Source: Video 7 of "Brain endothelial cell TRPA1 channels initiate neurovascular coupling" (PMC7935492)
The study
The authors isolate small vessel preparations from the mouse brain, consisting of a parenchymal arteriole with its attached capillaries. They apply compounds locally to the capillary ends from a micropipette and test how endothelial cells respond and communicate along the vessels.

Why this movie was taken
It is the control recording, in normal calcium-containing bath solution (aCSF), of a set of three that vary extracellular calcium. The preparation comes from a Cdh5-GCaMP8 mouse, which expresses the calcium indicator GCaMP8 only in the endothelium (grey, brighter when intracellular calcium rises). ATP (10 µM) is ejected onto the distal capillary extremities after 10 s; the pipette is not marked in the frames. Single panel, widefield epifluorescence, 20x water-immersion objective, originally recorded at about 23 frames per second. The printed clock runs from 00:00 to 01:00, most likely min:s, so about 60 s. Scale bar 50 µm.

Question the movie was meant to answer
Does endothelial calcium change after local ATP application in normal bath solution, and if so when and where?

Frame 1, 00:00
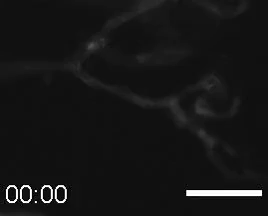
Brain capillaries are tubes of thin endothelial cells joined end to end and coupled by gap junctions, with pericytes on their outer face. They are more than passive pipes: in other work, capillary endothelium senses signals from active neural tissue and relays them upstream to the arteriole, whose smooth muscle relaxes and lets in more blood. ATP is a candidate messenger in this relay. It can open P2X channels, which admit calcium from outside, or activate G-protein-coupled P2Y receptors, which release calcium from the endoplasmic reticulum through IP3. Comparing this recording in normal aCSF with its companions at altered extracellular calcium should help separate those routes.

Only endothelium carries GCaMP8, so pericytes and smooth muscle are unseen here. A faint, straight vessel, probably the upstream side, divides into two branches, and the lower one splits again into fine, curled distal capillaries, the likely ATP targets.

ATP has not yet been applied, and the endothelium appears to be at rest: GCaMP8 is dim along nearly every segment, as expected for low cytosolic calcium. A few brighter patches, the clearest just beyond the first fork, may be thicker cell bodies, more indicator, or locally raised calcium; one frame cannot distinguish these.

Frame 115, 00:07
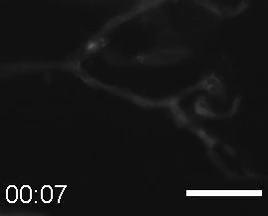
The endothelium stays at rest through the first seven seconds, before ATP is due: GCaMP8 remains dim and steady in the stem, both branches and the curled distal capillaries, with no transient or travelling rise in any segment. Resting cytosolic calcium is probably being held low by pumps that return it to the endoplasmic reticulum or expel it from the cell, balancing any slow leak.

The patch just beyond the first fork also keeps its brightness. That persistence argues against a brief calcium event there and favours a thicker cell body or more indicator, although a sustained local elevation remains possible.

In other work, brain capillary endothelium can show small spontaneous calcium events; none stands out here, though weak or very brief ones could be missed. This quiet baseline means that a clear rise soon after 10 s, especially one starting in the distal capillaries, could reasonably be attributed to the ejection.

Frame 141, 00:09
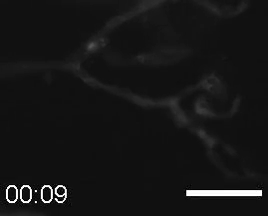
The endothelium is still at rest a second before ATP is due: GCaMP8 stays dim and unchanged in the stem, both branches and the curled distal capillaries, and no segment shows a rise above frame-to-frame flicker. The brighter patch beyond the first fork holds steady too, so its reading as a thick cell body or extra indicator stands.

Nothing here suggests that calcium has begun to climb, either spontaneously or from ATP leaking early out of the pipette, though a leak too weak to trigger a visible response cannot be excluded. The baseline therefore now runs almost to the moment of ejection. Once ATP arrives, the delay before any rise will include its diffusion to the cells as well as receptor signalling, so timing alone in this recording is unlikely to separate P2X entry from P2Y-driven store release.

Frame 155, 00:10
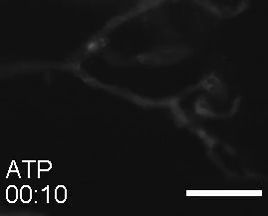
The endothelium has not yet responded as ATP delivery begins: the ATP label appears at 10 s, but GCaMP8 stays at its resting level in the distal capillaries, both branches and the stem. The curled capillary ends also hold their position, so there is no sign so far of the ejected fluid pushing on them, which matters because mechanical force can itself raise endothelial calcium.

A silent first moment fits either receptor route. ATP must first reach the cells, where surface ectonucleotidases probably begin breaking it down to ADP and adenosine. P2X channels could then admit calcium almost at once, whereas P2Y receptors need time to generate IP3 and open the stores, and GCaMP8 adds a short lag of its own. This frame marks the start of the stimulus, so the missing rise says nothing yet about whether these cells are sensitive to ATP.

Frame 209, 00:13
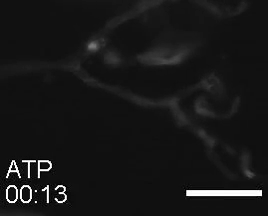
The endothelium has begun to raise its calcium, in some cells only. The tip of the lower distal capillary responds first: GCaMP8 climbs there within about half a second of the ATP label and peaks near 11 s, as expected if these cells lie closest to the ATP. A vertical length of capillary that was almost invisible at rest lights up in place, while the vessels beside it stay still. In a companion recording of the same vessels without bath calcium, ejection neither brightens nor moves this tip, so a calcium rise explains it better than a push into focus.

The next cells follow 2 to 3 s after ATP delivery. A slightly out-of-focus segment between the two branches rises from about 12.5 s, then at about 13.3 s a patch nearer the first fork and the bright spot beyond it. The stretch between segment and patch is still dark, so no continuous wave joins them. ATP may reach these cells at different times, or be passed on by release from their neighbours.

The curled capillaries, lower branch and stem stay near rest. The spot beyond the fork can evidently raise its calcium, whatever sets its resting brightness.

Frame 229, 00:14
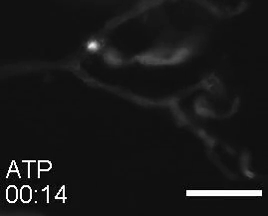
Calcium keeps rising in the cells that had already responded. GCaMP8 climbs fastest in the compact spot beyond the fork and more gradually in the neighbouring patch and the segment between the branches. None of these has begun to fall, so calcium is still entering the cytosol faster than pumps clear it, through entry from outside, store release or both. The distal tip, which peaked earlier, is losing a little signal.

The stretch between patch and segment now fills, from about 14.7 s, more than a second after both of its neighbours. These parts therefore look like one capillary in which calcium starts at two sites and closes the gap last. Diffusion or regenerative release from both sides could do this.

A new site is just joining: the thick inner end of the curled capillary starts to brighten faintly at about 14.6 s. The lower branch and stem remain near rest. Local differences in ATP exposure, receptor number or IP3 sensitivity probably explain the patchiness.

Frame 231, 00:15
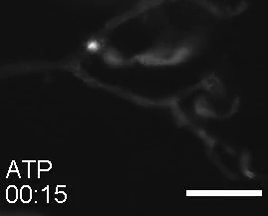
The endothelium holds almost the same pattern over this short step of the clock, only a fraction of a second. GCaMP8 stays raised in the compact spot beyond the fork, the neighbouring patch and the segment between the branches. The interval is too brief to call this a plateau or to say that the climb has ended, and the spot's core is near display white, which could hide a small further rise there.

The inner end of the curled capillary remains slightly raised. The part of the lower branch next to the first fork shows the first hint of a rise, too small to read alone. The stem stays dim, so any coupling between these cells has not yet carried a detectable calcium rise into it.

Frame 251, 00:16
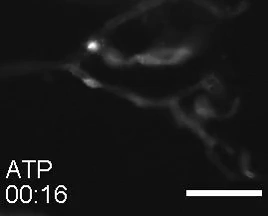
The calcium response now spreads to several new sites within about a second, 5 to 6 s after ATP delivery. In the lower branch the stretch next to the first fork brightens first, by about 15.4 s, then dips a little while a compact, spindle-shaped region beside it lights up within a few tenths of a second. The spindle is probably the thick part of an endothelial cell around its nucleus. A second patch farther along the branch rises more weakly.

The distal capillaries join as well. The inner end of the curled capillary, which started earlier, climbs by about half of its resting signal, and a short length of the lower capillary just past the second fork nearly doubles its own. Earlier responders stay high or still rise.

These sites rise nearly together with dim gaps between them, so calcium is not sweeping steadily inward from the distal ends. Each cell may cross its own threshold as ATP reaches it, or ATP released by responding cells may recruit others; in a published model of these capillaries, pannexin channels and P2X receptors form such a relay [PMC8861442]. The abrupt rises fit channel entry, regenerative store release, or both. Most of the stem stays dim.

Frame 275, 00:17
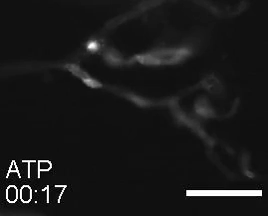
The lower-branch cell beside the first fork now drives calcium toward the fork in pulses. GCaMP8 in the roughly 12 µm between the spindle and the fork rises, dips and then rises higher, with crests near 17 and 18 s, about a second apart, while the spindle itself stays high and climbs smoothly. The spindle and the compact spot do not dip, so the pulses are not a focus change. The lit stretch joins the spindle without a gap and is probably the rest of the same thin endothelial cell, or one close neighbour.

Each crest could be a burst of release from IP3 receptors, which calcium first opens and then closes, or a renewed burst of entry; the calcium signal alone does not separate these.

The signal no longer stops cleanly at the fork: the first 10 µm or so of the stem brightens weakly. The patch farther along the branch and the site past the second fork rise a little more. The neighbouring patch passed its peak at about 16.5 s and is starting to fall, while the spot stays high. Farther up the stem calcium stays near rest; an electrical signal through gap junctions would go unseen by GCaMP8.

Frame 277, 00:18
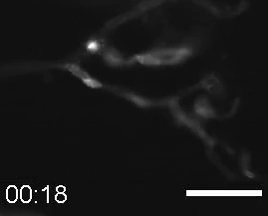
The endothelium keeps its calcium pattern nearly unchanged as the ATP label disappears, which probably marks the end of ejection after about 8 s. GCaMP8 stays high in the compact spot, the segment between the branches and the cell beside the fork, and raised more weakly in the lower-branch patch, the inner curled capillary and the length past the second fork. The neighbouring patch is slightly below its peak. The stem is dim except for the weak glow next to the fork.

No immediate general fall is expected. Residual ATP must diffuse away or be broken down by ectonucleotidases, and channels or stores already open may keep supplying calcium. From here, the decay will reflect both ATP loss and calcium removal by pumps, so a slow fall alone would not identify P2Y signalling.

The lower capillary tip keeps its shape and most of its brightness. It had already faded slowly during ejection, which suits a calcium rise being cleared better than a capillary held in place by flow.

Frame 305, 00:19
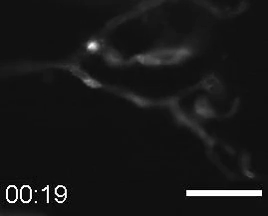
Calcium crosses the fork into the stem just as most responding cells begin to recover. At about 19 s a bright pulse runs from the lower-branch cell through the fork and roughly 10 µm into the stem, lasting under a second at its brightest and more than doubling the resting signal there. It coincides with a further crest in the stretch beside the fork, so this cell probably extends into the stem or has recruited a neighbour there. A much weaker rise then starts farther up the stem. The vessel does not shift, which argues against a focus change.

Meanwhile the spindle loses more than a quarter of its rise. The patch and segment have each lost roughly a fifth, and the compact spot about a tenth. SERCA and plasma-membrane pumps now outpace delivery in all of these, though at different rates. Falling ATP after ejection could cause the shared decline. Cells probably differ in entry, IP3 level, store content or pumping, because the late-recruited spindle falls fastest.

The lower capillary tip has not relaxed and fades only slowly.

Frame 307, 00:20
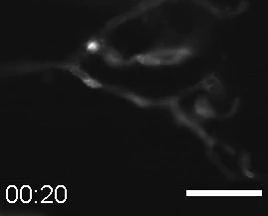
The endothelium shows no detectable change as the clock turns to 20 s. GCaMP8 is still raised, below its peak, in the compact spot beyond the fork, the neighbouring patch and the segment between the branches. The lower-branch cell beside the fork keeps the partly reduced level it had just reached, and the weak elevation in the stem persists.

This step may be only a fraction of a second, so it does not show that decay has stopped, only that calcium removal is too slow to see over this interval. The early responders are still raised about 2 s after the ATP label disappeared. Lingering ATP, remaining IP3 or continued calcium entry could each sustain them, and this frame does not favour any one of these.

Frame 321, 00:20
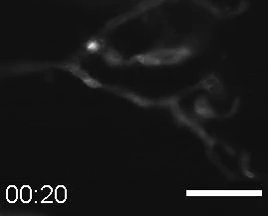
A weak calcium rise is moving up the stem while the cells that fired strongly keep recovering. GCaMP8 in the stem climbs gradually to about 30 µm upstream of the fork and reaches its maximum near 21 s, roughly a third above rest and far smaller than in the cells beside the fork. The rise comes later with distance, at some 5 to 10 µm per second, so it is a slow, fading spread and not an electrical signal. ATP relay between cells or calcium and IP3 passing through gap junctions could carry it; whether gap junctions do so in capillaries is not settled [PMC8861442]. The second fork also brightens slightly at this time.

The spindle of the lower-branch cell falls to about half of its peak rise, whereas the stretch toward the fork makes one more small pulse before dimming. The compact spot, the patch and the segment have each lost about a quarter or more. The late-recruited spindle is therefore still clearing fastest, which probably reflects cell-to-cell differences in entry, IP3 or pumping.

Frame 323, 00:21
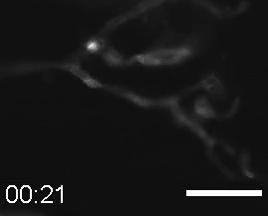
The endothelium shows no detectable change as the clock turns to 21 s. GCaMP8 nearly keeps its level in the compact spot beyond the fork, the neighbouring patch and the segment between the branches, all below their peaks. The lower-branch cell beside the fork stays partly reduced but above rest, and the weak rise in the stem holds.

The step is probably only a fraction of a second, too short to show further clearance, so it says nothing against the decline already under way. About 3 s after the ATP label disappeared, the early responders still hold roughly 70% of their rise. Pumps are therefore ahead of delivery but not by much. Whether stores or outside calcium supply the remainder cannot be told from this recording alone.

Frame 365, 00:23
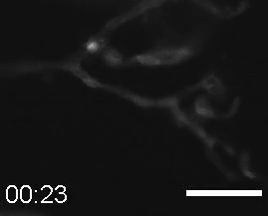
Calcium clearance gathers pace in every responding cell. GCaMP8 falls by about 24 s to less than half of the peak rise in the compact spot beyond the fork and the segment between the branches, continuing a decline that began soon after 17 s. The inner curled capillary, the length past the second fork and the lower-branch patch also fade. The stem's weak signal starts to ebb, and the second fork keeps its slight, late rise. The upper branch does not change, which argues against bleaching or a general focus shift.

The lower-branch cell beside the fork is closest to recovery, and its spindle has nearly merged with the dim branch around it. It lit up later than the spot and segment, so cells are not switching off in the order they switched on. The neighbouring patch behaves differently: its fall slows and it still holds more than half of its rise.

The shared decline, about 5 s after the ATP label disappeared, fits falling ATP with SERCA and plasma-membrane pumps still working. Receptor desensitisation or partly emptied stores could contribute. Calcium remains available outside, but any entry no longer matches removal.

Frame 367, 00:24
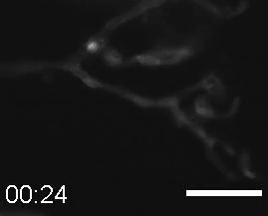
The endothelium shows no detectable change as the clock turns to 24 s. GCaMP8 keeps its partly reduced level in the compact spot beyond the fork and in the segment between the branches, while the lower-branch cell beside the fork stays close to the dim branch around it. No new cell is recruited, and no fading cell rises again.

The step is probably only a fraction of a second, whereas the recent decline took about 2 s to become clear, so this stillness does not mean that calcium removal has stopped. About 6 s after the ATP label disappeared, the early responders have still not recovered fully. Some IP3-driven release or calcium entry probably continues to offset the pumps, but this frame cannot distinguish that from slow clearance alone.

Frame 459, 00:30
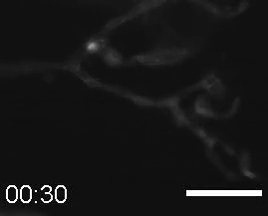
The compact spot beyond the fork stops recovering and begins to fire again, while the cells around it clear their calcium. GCaMP8 in the spot falls to about 27 s, then rises in a smaller second peak near 29 s, staying far above its resting brightness. The neighbouring patch and the capillaries beyond do not rise with it and the vessels hold still, so this is a local calcium event and not a focus change. It comes 11 s after the ATP label vanished, which suggests that lingering ATP, remaining IP3 or refilled stores can still trigger release or entry in this cell.

The neighbouring patch holds a plateau at just over half of its peak rise, so supply and removal balance there. The segment between the branches, by contrast, clears most of its calcium, as expected when SERCA and plasma-membrane pumps outpace a fading supply. The lower-branch cell beside the fork, the distal sites past the second fork and the stem are back near rest; that lower-branch response lasted about 12 s. The distal tip, which had been fading, brightens slightly again.

The preparation therefore shows single transients in most cells but repeated activity in one.

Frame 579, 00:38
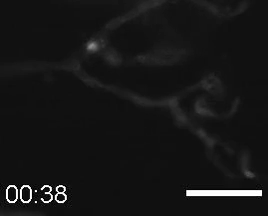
The compact spot beyond the fork keeps pulsing, with two further calcium peaks near 32 and 37 s. GCaMP8 rises and falls over about 2 to 5 s each time without returning to rest, and its neighbours do not follow. Repeated peaks in one place fit cycles of IP3-driven store release, where high calcium closes the receptors and pumps refill the store, perhaps fed by entry from the bath; this is a guess, since GCaMP8 reports only the calcium level. The spot's overall brightness falls little because each pulse renews it.

The neighbouring patch ends its plateau and dims to about a third of its peak rise, and the segment between the branches fades to a faint haze. This slow tail fits pumps working at low calcium, where they run more slowly.

The lower capillary tip, which had faded up to about 22 s, has brightened again to nearly its first level. With nothing else shifting, a second, slow calcium rise there is the likeliest reading. About 20 s after the ATP label vanished, then, activity persists at two sites while the stem and lower branch are at rest.

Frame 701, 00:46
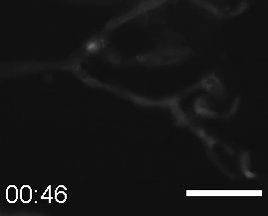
The compact spot fires one more clear calcium pulse, near 42 s, with a small one near 45 s, and its activity is running down. Each peak is lower than the last and the level between them drops toward rest, as expected if the drive for release or entry is fading while SERCA and plasma-membrane pumps clear the remainder. Most of the brightness it held through this period was therefore calcium, not just a thick or indicator-rich cell body.

The patch beside the spot falls steadily until it almost merges with the background, and the segment between the branches loses only a little more from its faint haze. The stem and lower branch hold steady, which argues against bleaching or a general focus change.

The lower capillary tip stays bright, keeping its slow second rise. About 28 s after the ATP label vanished, no further cell is recruited, and most of the network is quiet although the bath still supplies calcium.

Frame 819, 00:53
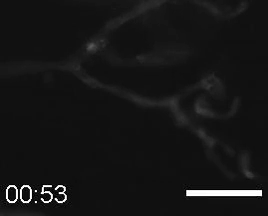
The endothelium has nearly returned to rest, with only small losses of signal in the cells that responded to ATP. GCaMP8 in the compact spot beyond the fork declines smoothly to almost its starting brightness, without further pulses, so its repeated firing has ended. What persists matches its brightness before ATP and probably reflects a thick or indicator-rich cell body. The patch and the haze in the segment between the branches thin to near baseline.

The lower capillary tip is the exception: it starts to fade but remains well above its level before ATP, with no change in its neighbours. Calcium there is probably being cleared last, although ejection has long ended.

The stem, lower branch and curled capillaries hold steady. The cells have largely restored low calcium even though their bath still supplies it. This recovery does not reveal whether the original rise came from stores, entry or both.

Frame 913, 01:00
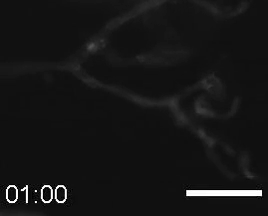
The endothelium ends the recording at rest almost everywhere: GCaMP8 is low and steady in the stem, both branches, the curled capillaries and the segment between the branches. The compact spot beyond the fork is back at its brightness before ATP, which confirms that this level is its own baseline.

The lower capillary tip keeps dimming but is still above its starting level. Nothing else moves, so the last of a long local calcium rise explains this better than a shift in focus.

In normal bath calcium, then, ATP was followed within about half a second by a rise at the distal tip, from 2 to 3 s by cells near the first fork, and from about 5 s by the lower branch and distal capillaries, with a weak, slow spread into the stem. Most cells gave single transients, whereas the compact spot pulsed repeatedly until about 45 s. The companion recording of the same vessels in calcium-free bath shows no rise at all, and the response returns when calcium is restored. The response therefore depends on outside calcium, which favours entry such as through P2X channels as its trigger, though store release could still amplify it.

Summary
Brain capillary endothelium forms tubes of coupled cells that can sense ATP and, in other work, signal upstream to the arteriole. ATP can open P2X channels or drive P2Y-linked store release, while pumps restore low calcium. GCaMP8 stayed low until ATP delivery at 10 s. The distal capillary tip rose first, within about half a second. By 13 s calcium climbed in the segment between the branches, then in the neighbouring patch and the compact spot beyond the first fork. At 15 to 16 s a lower-branch cell beside the fork, a patch farther along that branch, the inner curled capillary and a length just past the second fork joined. The stretch beside the fork pulsed about once a second, and at 19 s one pulse ran some 10 µm into the stem; a weak rise followed farther upstream, peaking near 21 s. The ATP label vanished at about 18 s, as the strong responders began to fall. Most had recovered by about 28 to 36 s. The compact spot kept pulsing, with peaks near 29, 32, 37 and 42 s. By 60 s all but the distal tip was at its starting level.

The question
Yes: endothelial calcium rises after local ATP in normal bath solution, for this one preparation. The frame at 00:00 shows rest, 00:13 the tip and first responders, 00:17 the spread to the lower branch and distal capillaries, 00:20 the start of decline with weak spread into the stem, and 01:00 near-complete recovery. Strong responses lasted from about 12 s to more than 30 s depending on the cell. The companion recordings show the same vessels: in calcium-free bath ATP gives no rise anywhere, tip included, and the response returns with calcium, then with a clear stem rise. In another preparation the P2X blocker PPADS abolishes the ATP response. Together these favour calcium entry, probably through P2X, as the trigger. They do not exclude store release as an amplifier, since calcium-free bath can also run stores down. If ejection was matched, the silent calcium-free recording argues against mere displacement, though not against calcium entry caused by force; the PPADS recording makes that less likely.

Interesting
1. The tip responded first, but calcium then appeared at separate sites with dim gaps, not as one continuous wave. ATP arrival, receptor density, or relay by ATP released through pannexin channels, as in a published model [PMC8861442], could explain this. I am confident of the order, not the cause. Co-ejecting a dye with ATP, degrading extracellular ATP and blocking pannexin or gap junctions would help.

2. Cells recovered very differently. The lower-branch spindle rose late yet cleared early, while the compact spot fired again at least four times after ATP ended. The neighbours did not follow, so focus is an unlikely cause. Cycles of store release or renewed entry could drive this. Removing bath calcium during the pulses, or blocking IP3 receptors or SERCA, could test it.

3. Calcium beside the fork came in pulses about 1.2 s apart, and one entered the stem before a fading spread at some 5 to 10 µm per second. I am confident of the pulses and moderately sure of the weak spread. The much stronger stem response after calcium was restored suggests that the stem can respond. Confocal imaging with cell-border labelling, plus voltage imaging, could show how the signal crosses the fork and whether a faster electrical one goes with it.

